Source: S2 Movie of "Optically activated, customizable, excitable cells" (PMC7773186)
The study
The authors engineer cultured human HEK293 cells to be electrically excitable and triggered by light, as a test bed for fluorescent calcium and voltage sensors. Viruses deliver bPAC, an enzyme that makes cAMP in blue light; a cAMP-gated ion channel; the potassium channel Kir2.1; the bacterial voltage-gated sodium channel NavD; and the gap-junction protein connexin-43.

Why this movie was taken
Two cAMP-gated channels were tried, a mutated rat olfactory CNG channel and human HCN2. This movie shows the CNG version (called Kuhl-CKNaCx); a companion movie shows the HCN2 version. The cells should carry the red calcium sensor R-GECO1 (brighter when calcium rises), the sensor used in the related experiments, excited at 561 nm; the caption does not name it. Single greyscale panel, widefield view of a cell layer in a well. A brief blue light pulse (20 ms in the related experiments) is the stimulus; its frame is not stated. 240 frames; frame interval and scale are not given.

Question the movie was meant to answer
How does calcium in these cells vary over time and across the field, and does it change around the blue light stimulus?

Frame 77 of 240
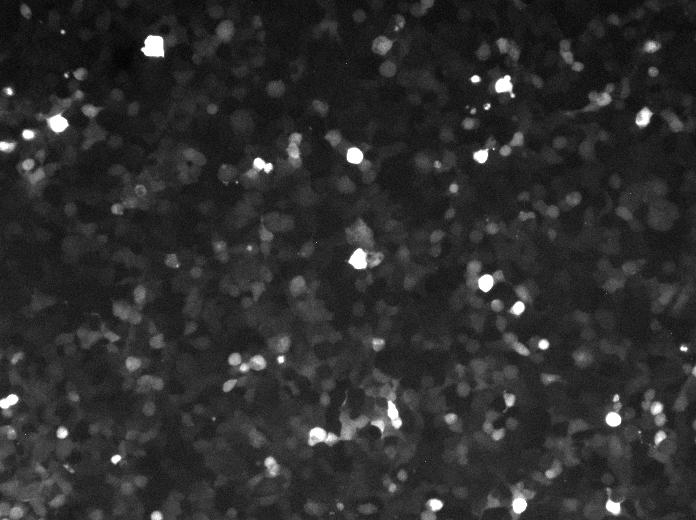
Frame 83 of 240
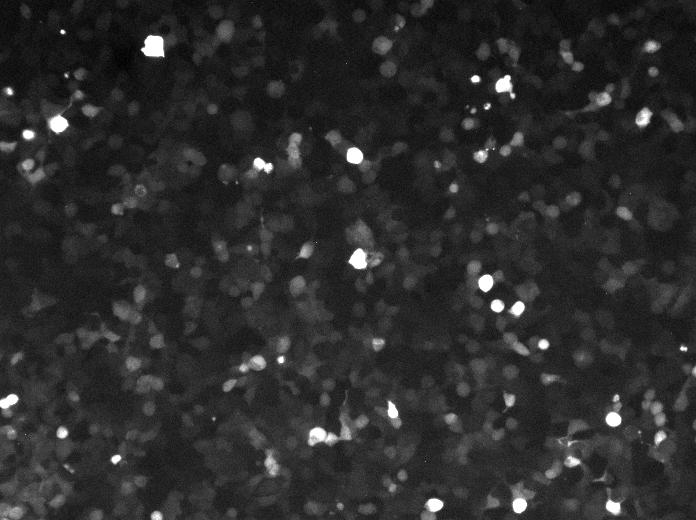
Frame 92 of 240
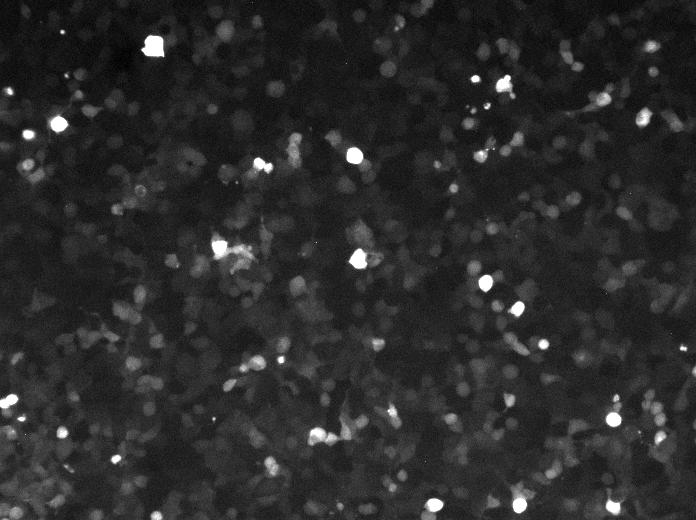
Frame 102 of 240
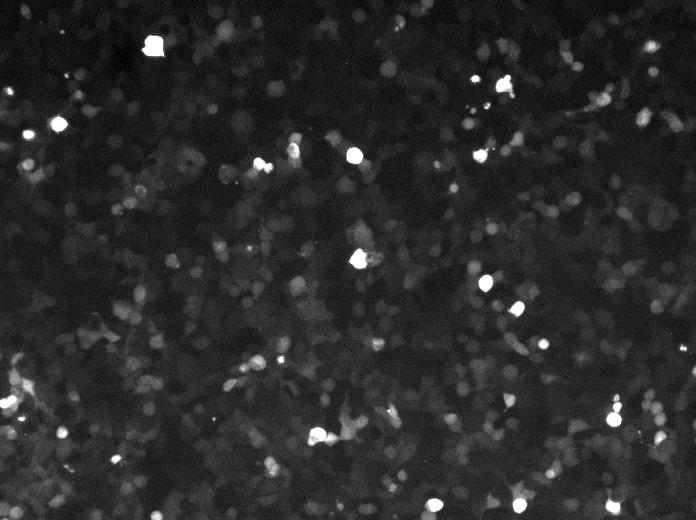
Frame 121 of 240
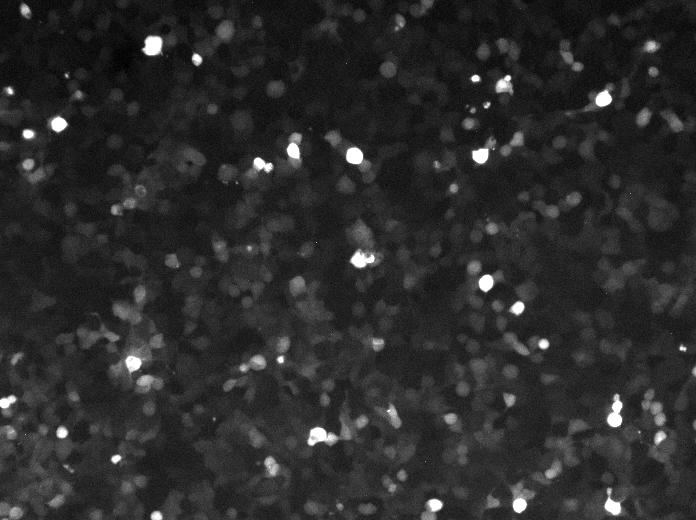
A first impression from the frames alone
Followers light in near-to-far order and clear while their leader stays saturated. Seen in several separate events: one cell saturates, nearby thin or flat cells light one to a few frames later, more distant ones after that, and all dim while the leader remains high for many more frames. Steady calcium leakage through connexin-43 predicts followers that stay raised as long as the leader. Inference: the leader emits a short pulse at its own onset (released ATP, or IP3 through gap junctions), then sustains its own calcium by a different flux. The lower-left leader also sat on a moderate plateau in the early frames without visible neighbour activity, which fits a signal tied to onset. The upper-left event at frames 129 to 139 is an exception, because its leader clears with its followers.

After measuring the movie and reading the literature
Brief calcium bursts around some bright cells
In a sheet of engineered human cells, a minority of cells that light up with calcium (5 of 37 counted) are ringed by neighbours that light and fade within a few frames, in near-to-far order in some cases and while the first cell stays bright in some, which resembles known calcium waves although the cause was not tested.

No test of mechanism was possible: none of the movies opened is known to lack connexin-43, and none applies a blocker or reports extracellular ATP. What follows is a description of timing, with an inferred cause.

A minority of bright cells in this sheet of engineered HEK293 cells become the centre of a small calcium flower. Five of 37 leaders lit more than a quarter of their surroundings; 21 of 37 lit almost none. Leader onset is therefore not a sufficient trigger. Still, around 43 leader onsets, neighbours responded well above chance (9.3% against 1.5% at 24-34 px), with no excess beyond 44 px.

Nine centres were examined, including those of the first reader. Three, among them the frame-77 event, failed or could not be judged. In the remaining six, near-to-far order reaches p<0.05 in three (frames 89, 119, 181) and survives correction in two (89, 181). Median follower width is 3-4 frames in all six, though single patches lasted 20-25 frames in two. Leaders outlast followers in four of six, and a stable saturated plateau rules out clipping in two (181, 182). All elements together, with corrected order, occur only at frame 181. The frame-119 event is confounded: its neighbours flash on the probable second blue pulse. At 129 one small patch precedes the leader.

Same-type cells in S4 repeat the excess and give one clear example, but also an event whose neighbours rise no later than the leader and one with reversed order. HCN2 cells in S3 show a weak excess and no order.

A diffusing messenger such as ATP or ADP is the leading explanation, at about 50%: spread is slow, local, delayed and apparently discontiguous. IP3 through gap junctions, about 30%, cannot be separated from it. Steady calcium leakage and electrical spread fit less well. That the leader emits only a short pulse is not shown, since neighbours may desensitise under lasting release.

The authors already named a 'bursting rosette pattern'. S6-S8 Figs, which I opened, pool events without positions; the main figures and S5, S9 and S10 Figs were not opened. Their wells without added connexin-43 remain active after light, which does not settle local spread. The nearest published case is the astrocyte wave with a large rise in the starting cell and transient ATP-driven distal rises; rotavirus waves share the separately fuelled leader. What is added here is a count and timing in another cell system, not a new phenomenon.

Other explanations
1) IP3 through Cx43/Cx45 gap junctions, about 30%. FOR: Cx43 was added; first followers often abut the leader; local reach. AGAINST: apparently discontiguous followers, though thin contacts cannot be excluded. Not separable here; mixed gap-junction and ATP spread is known (PMC5640625).
2) Electrical spread through Cx43, about 5%. FOR: the cells were built for it. AGAINST: delays of several frames over about 60 um (time scale inferred).
3) Steady calcium leak through connexin-43, about 5%. AGAINST: median followers fall to -0.06 to 0.20 of peak 6-8 frames after peaking while 4 of 6 leaders remain saturated longer than the followers. Some long-lasting patches fit it.
4) Saturation or halo, about 5% for the whole pattern. It can explain the leader/follower duration gap at 83 and 129, possibly at 89 and 119, but not the plateaus at 181 and 182 or separately outlined late followers.
5) Shared trigger or coincident firing, about 5%. Time-shuffled controls reject chance as a general cause, but a blue-pulse contribution at 121, or a shared cause at one place and time, is not excluded.

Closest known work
Nearest opened: PMC5640625, mechanically started astrocyte waves. Same: largest rise in the starting cell; transient distal rises carried slowly (9.3 um/s) by extracellular ATP, detected by HEK293+GCaMP2 cells. Differs: mechanical trigger, astrocytes, faster; proximal neighbours stay raised through gap junctions, unlike the brief near neighbours here; and connexin hemichannels were not involved.
Also opened: PMC10790754, rotavirus-infected cells release ADP and P2Y1/IP3R waves run through neighbours, while the infected cell's own calcium does not need IP3R. Same logic of a separately fuelled leader; differs in infected MA104 cells.
Left as new: only a count and timing of such events in these engineered HEK293 cells.
Abstract only: PMC6312409, cochlear waves independent of extracellular ATP, precedent for rival 1; PMC5553643, nucleotide waves in microglia. From memory, not retrieved by searches 27 and 33: Arcuino 2002, Cotrina 1998; leads only.

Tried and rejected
Chance: rejected by time-shuffled controls. Block-level correlations overstate order because blocks in one cell are not independent; replaced by patch permutation. Frame 77, 170 and 204 centres were dropped as above. Early plateau of the lower-left leader is real (about 175-185 grey levels, fading by about frame 40) but its neighbours were not measured then and its onset predates the movie, so it does not support an onset-tied signal. S3 gave no ordered event. A bare-field comparison for the pulse frames showed jumps also at 66, 187 and 195, so the pulse assignment rests on the match with S3.

